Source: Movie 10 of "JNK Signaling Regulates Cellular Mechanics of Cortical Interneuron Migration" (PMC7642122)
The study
The authors culture explants of mouse embryonic day 14.5 medial ganglionic eminence (MGE) on a layer of dissociated cortical cells. They film interneurons migrating out of the explants and test what JNK signaling does, using a drug inhibitor or gene deletion.

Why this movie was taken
It follows the primary cilium in live interneurons. Green is GFP from the Dlx5/6-Cre-IRES-EGFP transgene, which labels the interneurons. Magenta is Arl13b-tdTomato, an electroporated primary cilium marker. Three clips play one after another, introduced by title cards: one control interneuron (DMSO vehicle), then two interneurons in 20 µM SP600125, a pan-JNK inhibitor. Open arrowheads mark the marker-expressing cells. Confocal z-series, 40x objective, every 2 to 2.5 min. Scale bar 15 µm; a clock is printed, apparently h:min:s. Whether it restarts with each clip is not stated. In the paper, a swelling means a cytoplasmic dilation in the leading process.

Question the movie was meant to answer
Where is the primary cilium within the cell over time, and does this differ between control and inhibitor-treated cells?

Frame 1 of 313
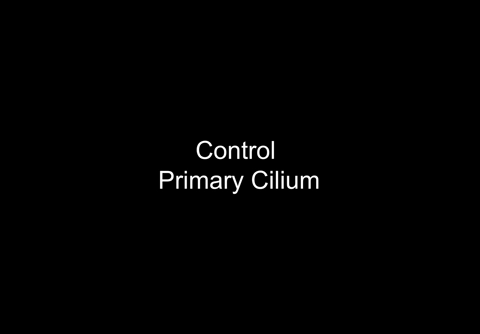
MGE interneurons are born in the ventral forebrain and migrate tangentially into the cortex; here they crawl out of an explant over dissociated cortical cells. Each carries a leading process that explores and branches ahead of the soma, and it advances in jumps. From other work, a cytoplasmic swelling forms in the leading process and the centrosome, Golgi and associated organelles move into it. The nucleus then follows, drawn by microtubule-based pulling at the front and pushed by actomyosin contraction at the rear. The primary cilium grows from the mother centriole, so its position should also report roughly where the centrosome sits. It is a signalling antenna too, and in other studies disrupting cilia or Shh signalling impairs interneuron migration.

Dlx5/6-driven GFP outlines the cell, while Arl13b-tdTomato, a small GTPase enriched in the ciliary membrane, marks the cilium, although overexpressed Arl13b can lengthen cilia or spill into other membranes. The experiment asks whether JNK, whose substrates include microtubule regulators such as doublecortin and MAP1B, helps keep the cilium placed ahead of the nucleus. SP600125 also hits other kinases, so it cannot settle JNK's role alone.

No cell is visible yet: the card announces the control clip, so the cilium's starting position remains unknown.

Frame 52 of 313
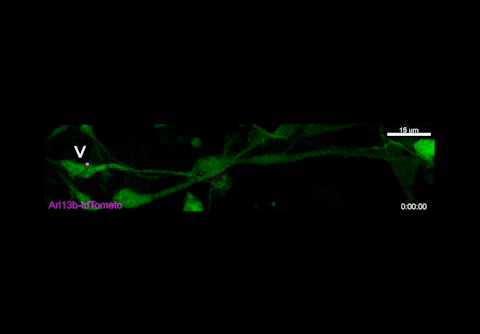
The control interneuron starts with its cilium at the soma, close to where the leading process emerges. Arl13b-tdTomato is confined to one compact spot at the edge of the cell body, on the side facing the long process, so the ciliary membrane is probably labelled without much spillover. If the cilium marks the mother centriole, the centrosome sits at the front of the soma, a position from which microtubules could link the nucleus to the process. The nucleus itself is unlabelled, so the exact spacing is unknown.

The process runs roughly 30 µm to a neighbouring interneuron, where overlapping neurites hide its tip. It thickens slightly just beyond the soma, but there is no distinct swelling, so the cell may be between nuclear jumps. Neighbours express GFP but lack a clear ciliary spot, as expected if electroporation reached few cells. The clock reads zero, so movement and direction of travel are still to be shown.

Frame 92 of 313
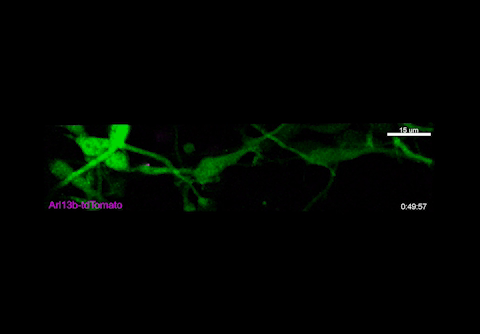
The control interneuron completes one swelling-and-jump cycle and begins another, with its cilium leading both times. For about 25 minutes the cilium keeps to the front edge of a slowly advancing, elongated soma. By 27 to 30 minutes the Arl13b-tdTomato spot lies on a small spindle-shaped swelling, which a narrow neck joins to the now rounded soma, and the separation reaches about 9 µm centre to centre. The soma then moves about 7 µm between 30 and 35 minutes and merges with the swelling, leaving the cilium at its front edge. This is the order expected if the centrosome enters the swelling with the cilium and positions microtubules to pull the nucleus after it, although neither is labelled.

The soma then nearly stalls, yet the cilium continues. By 50 minutes it lies about 7 µm ahead of the soma's front edge, on a second spindle-shaped swelling beyond a thin neck. The spot has covered about 21 µm overall and the soma about 12 µm, so the separation reflects real movement ahead of the cell body, which also settles the direction of travel. Whether the soma follows again is not yet shown.

An unmarked neighbour moves the same way, jumping about 12 µm early, then pausing with a rounded soma, so stop-and-go movement is not peculiar to the marked cell.

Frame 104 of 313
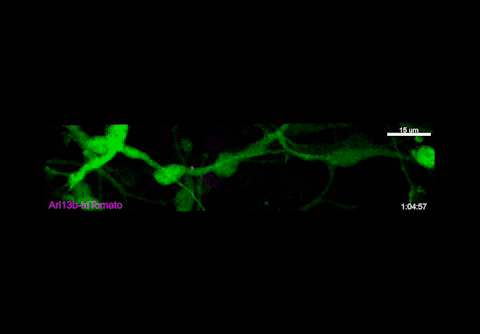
The control interneuron completes its second cycle: its soma jumps into the swelling, presumably carrying the unlabelled nucleus. Until about 55 minutes the soma stays nearly still while the cilium and swelling advance, stretching the separation to roughly 13 µm centre to centre, wider than in the first cycle. By 57 minutes the cell body tapers into the neck, and within the next 2.5 minutes it moves about 13 µm and merges with the dilation.

This burst fits force stored at a narrow neck and then released, with microtubule pulling in front and actomyosin squeezing behind; the pointed rear of the soma just after the jump is compatible with both and cannot separate them.

The jump brings the soma almost level with the cilium, which stays in its front half. The cilium then advances about 10 µm in 5 minutes to sit just ahead of the soma, before any distinct new swelling is evident. The centrosome is probably being repositioned for another cycle. Two successive cycles in the same order make it unlikely that the cilium's lead was a chance position.

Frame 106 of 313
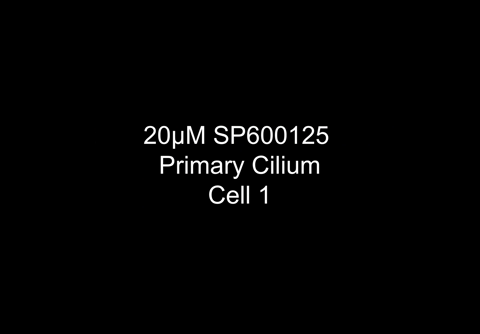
The control interneuron's record ends at about 65 minutes, with its cilium just ahead of the soma after two complete swelling-and-jump cycles. Whether a third swelling would have formed there remains unknown. No cell is visible on this card, which introduces the first interneuron in SP600125.

The inhibitor competes with ATP in JNK, so phosphorylation of JNK's microtubule-regulating substrates should fall. If that signalling helps hold the centrosome forward, the cilium may linger at the soma, drift back past it, or move without a steady direction. If JNK acts mainly on the coupling between centrosome and nucleus, or on rear contraction, the cilium could still enter a swelling while the soma fails to follow. Normal leading and jumping would argue against either role in that cell.

This will be a different cell, not the control before and after treatment, so ordinary cell-to-cell variation could also explain a difference.

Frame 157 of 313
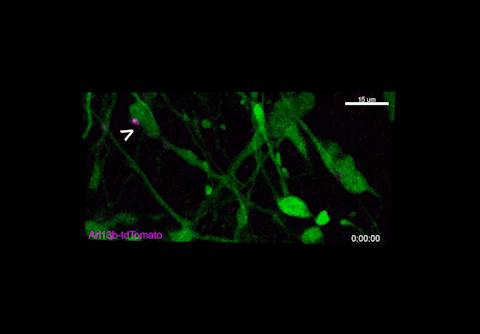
The first interneuron in SP600125 starts with its cilium on the flank of the soma, not at the base of a leading process as in the control. Arl13b-tdTomato forms one compact spot at the cell body's side, so a cilium is still present. A thin neck leaves the opposite end of the soma and widens into a spindle-shaped dilation roughly 20 µm away. If that dilation belongs to this cell and lies ahead of it, the cilium, and presumably the centrosome, has not entered it, unlike the control cilium during its swelling phase. Weakened forward positioning of the centrosome would explain this.

One time point cannot show that. Another process leaves the far end of the soma, so the front is not yet certain, and the dilation could be part of an overlapping neighbour. A much fainter signal in the neck is too weak to call a second cilium. The clock restarts at zero, and time already spent in the drug is not stated.

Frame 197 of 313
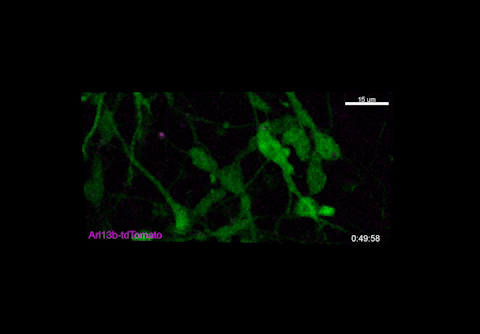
The inhibitor-treated interneuron moves its soma forward without its cilium ahead of it. During the first 15 minutes the cilium travels with the cell but crosses the rear half of the soma from one flank to the other, while the soma elongates into the neck. Between 15 and 20 minutes the soma moves roughly 12 µm into the dilation, which confirms that this was the cell's own swelling and marks its front. That burst is about as long and nearly as quick as the control's larger jump. The Arl13b-tdTomato spot is at the rear tip by 17 minutes and stays behind on a thin trailing process, about 16 µm from the soma centre. The separation barely changes through 50 minutes as the soma nearly stalls.

Swelling formation and somal translocation therefore did not require a leading cilium here. Rear actomyosin contraction or microtubules not anchored at the centrosome could have moved the nucleus. If the centrosome remains with the cilium, JNK inhibition may have weakened its forward anchoring or its coupling to the nucleus. The spot also dims, probably from bleaching or focus, and a shed ciliary fragment on the trailing process cannot be excluded.

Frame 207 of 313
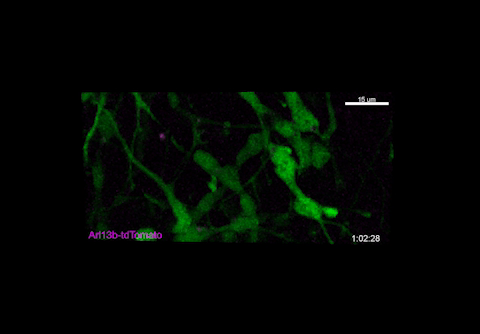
The inhibitor-treated interneuron still fails to bring its cilium forward. Over about 12 minutes the Arl13b-tdTomato spot moves less than 1 µm, while the soma elongates and its rear creeps about 2 µm ahead, so the separation widens slightly to about 18 µm. The soma pushes its front into the neck, perhaps starting another translocation, but no burst like the one between 15 and 20 minutes follows, and the overlapping cell ahead hides whether a new swelling has formed.

In the control, cilium and soma took turns advancing; here the cilium takes no turn. If it is still on the mother centriole, the centrosome is stranded behind and forward microtubule pulling is probably poorly organised. The trailing process is now harder to follow, however, so a shed ciliary fragment remains possible.

A bright neighbour's soma advances about 8 µm toward its own swelling, so cells in this culture can still move their somata. The drug has not simply shut down motility.

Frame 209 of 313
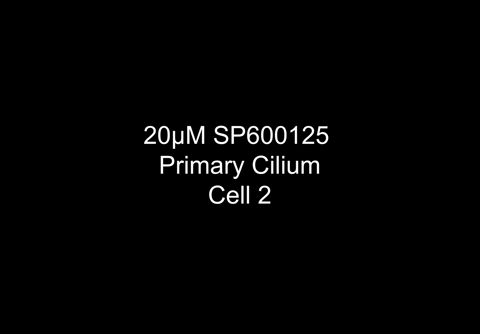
The first inhibitor-treated interneuron's record ends shortly after 62 minutes with its cilium still about 18 µm behind the soma when last seen, so whether the cilium would ever have caught up remains unknown. No cell is visible on this card, which introduces a second interneuron in SP600125.

This cell can help separate the explanations left open. A cilium that again trails would make weakened forward anchoring of the centrosome more likely. One that moves back and forth past the soma would suggest that microtubule motors still transport the centrosome but the cell no longer holds it at the front. Such movement would also show a cilium still attached to a living cell, unlike a shed fragment. A cilium that leads into a swelling, as in the control, would point to cell-to-cell variation or an incomplete drug effect. Even a matching result could not exclude other kinases hit by SP600125.

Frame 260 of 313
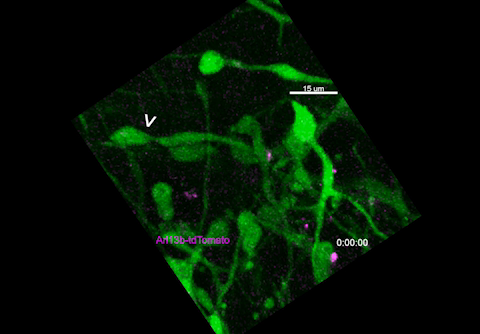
The second inhibitor-treated interneuron starts with an elongated soma joined by a narrow neck to a long dilation, centred roughly 17 µm away. If that dilation is its own leading-process swelling, the cell has built one in SP600125, as the first treated cell did. A dimmer cell overlaps the dilation, and the direction of travel is not yet known.

The marked cell shows no distinct Arl13b-tdTomato spot, only perhaps a faint signal in the soma, so its cilium cannot yet be placed. It may be dim, out of focus or short, and its absence from view does not mean JNK inhibition removed it. Brighter spots lie beside other cells or apart from any clear soma; some are probably cilia of cells without GFP, or debris.

An unmarked neighbour also has a rounded soma and a swelling about 23 µm away, with a small pale spot in the neck, possibly a cilium between them. The clock restarts at zero, so coordinated movement must show which signal belongs to which cell.

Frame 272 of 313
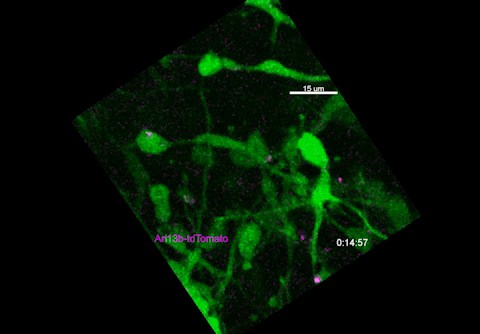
The second inhibitor-treated interneuron moves forward while its cilium stays at the soma, shifting from the front half back to the flank. The soma advances about 8 µm toward its swelling, mostly between 2.5 and 7.5 minutes, then rounds up and nearly stalls. This sets the direction of travel. The Arl13b-tdTomato spot becomes clear only as the soma arrives, lying in its front half until about 12 minutes, then slips back roughly 3 µm to just behind the soma's centre.

The swelling meanwhile moves about 10 µm ahead and the neck stretches to roughly 8 µm, yet the cilium does not enter either. In the control, the cilium kept advancing at this stage. Microtubule motors probably still move the centrosome here, but forward anchoring may be weak. One small backward step could also be rotation of the soma, so sustained reversal remains to be shown.

A bright neighbour's soma moves about 9 µm toward its branching dilation, so translocation continues in the drug.

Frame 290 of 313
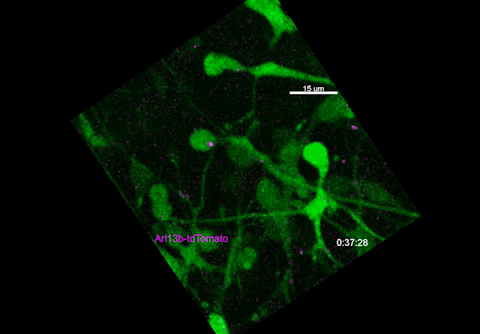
The second inhibitor-treated interneuron still makes a full somal jump, but its cilium shuttles within the cell body instead of leading into the swelling. The Arl13b-tdTomato spot moves from the rear half of the soma at 17 minutes, through the centre, to the front edge at 25 minutes. The soma then jumps about 12 µm within 5 minutes, nearly as far as the control's jump. Afterwards the spot lies near the soma's centre, and by 37 minutes it is back at the front, at the base of the neck.

Travelling with the soma through the jump shows that this cilium belongs to a living cell and is not a shed fragment. The repeated forward shifts suggest microtubule motors can still move the centrosome, which weakens the idea of a general failure to position it forward. Holding it there, or moving it on into the swelling, may be what is impaired, although soma rotation could contribute to the shifts.

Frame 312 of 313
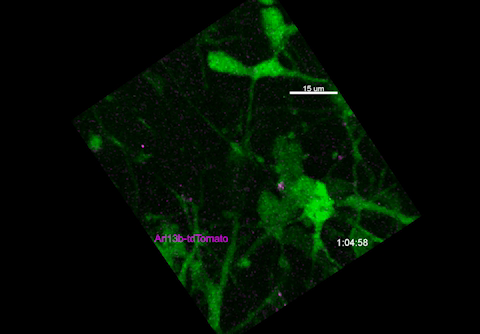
The second inhibitor-treated interneuron makes two more somal jumps, while its cilium drops behind, overtakes the soma, and finishes behind again. Between 37 and 42 minutes the soma moves roughly 15 µm into the swelling, but the Arl13b-tdTomato spot moves only about 9 µm. It is drawn out along the tapering rear of the cell at 40 minutes and stays in the rear part of the soma through 50. In the next 2.5 minutes it moves about 8 µm forward while the soma hardly moves, reaching the soma's front edge at the base of the next dilation. Only then does the soma jump about 9 µm, by 55 minutes, drawing level with the cilium. The cilium then stalls as the soma moves on, ending at the rear edge, though overlap with the bright neighbour blurs the distance. A fainter spot nearby drifts steadily the opposite way and probably belongs to the dim overlapping cell.

The forward run before the jump has the control's order, cilium first and soma second, so the centrosome can probably still be pulled forward. It is not held there, and it gets no farther than the swelling's base, whereas the control cilium went into its swellings. The two treated cilia trailed or shuttled. This supports a JNK role in ciliary positioning, but three cells and one imperfectly selective inhibitor cannot establish it.

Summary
MGE interneurons migrate in a cycle: the leading process swells, then the soma jumps forward, presumably carrying the unlabelled nucleus. The cilium grows from the mother centriole, so Arl13b-tdTomato should roughly report the centrosome, which is thought to organise microtubule pulling while actomyosin contracts behind.

The control completed two cycles. Its cilium held the front of the soma for 25 minutes, led by about 9 µm on a first swelling at 30 minutes, and the soma followed by 35. It then led by about 13 µm on a second swelling at 55 minutes, the soma jumped about 13 µm, and the cilium moved ahead again by 65.

The clock restarts for each treated cell. In the first, the cilium slipped to the rear while the soma jumped roughly 12 µm into its swelling between 15 and 20 minutes; the cilium was last seen, at about 62 minutes, about 18 µm behind. In the second, the cilium shuttled along the soma, reaching the front at 25, 37 and 52 minutes, each time just before a somal jump, but finished at the rear by 65.

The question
The movie answers partly. The control cilium stayed at the front of the soma or ahead of it, on the swelling, except when the jumping soma drew almost level (frames 52–104). The first treated cilium began on the flank and became stranded behind (frames 157–207). The second moved between front, centre and rear and got no farther than the base of the swelling (frames 260–312). Position therefore differs clearly among these cells, and the treated cilia were not held forward. One control and two treated cells cannot show how typical this is, SP600125 hits other kinases, and neither centrosome nor nucleus is labelled. A rear position is not unique to JNK inhibition either: in other work the Golgi lay behind the nucleus in about 30% of MGE cells on pure N-cadherin (PMC4522564). Overlapping neighbours blur the final distance in the second cell.

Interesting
1. Both treated somata jumped about 12 µm within about 5 minutes, as far as the control, without a cilium sitting in the swelling. Rear contraction or non-centrosomal microtubules may suffice. I am confident of the movement, not the mechanism. Label centrosome, nucleus and myosin II, then inhibit myosin II locally at the rear.

2. The second treated cilium reached the soma's front before each of three jumps, at 25, 37 and 52 minutes, the last time from the rear in 2.5 minutes, but was left behind in the second jump. Forward centrosome movement may help time jumps, while what fails in the drug is holding it forward. The first treated cell jumped without it, so it is not required; soma rotation is an alternative. Confidence is low. Track centrin and nucleus through many cycles, with and without dynein inhibition.

3. The first treated cilium barely moved on the trailing process after the soma jumped. In a companion movie of the same study, a centrin-labelled centrosome is also left on a trailing process in SP600125, so a stranded centrosome is more likely than a shed cilium. I am confident of the separation, less so of its cause. Co-image Arl13b with centrin, then wash out the drug to see whether the pair returns.

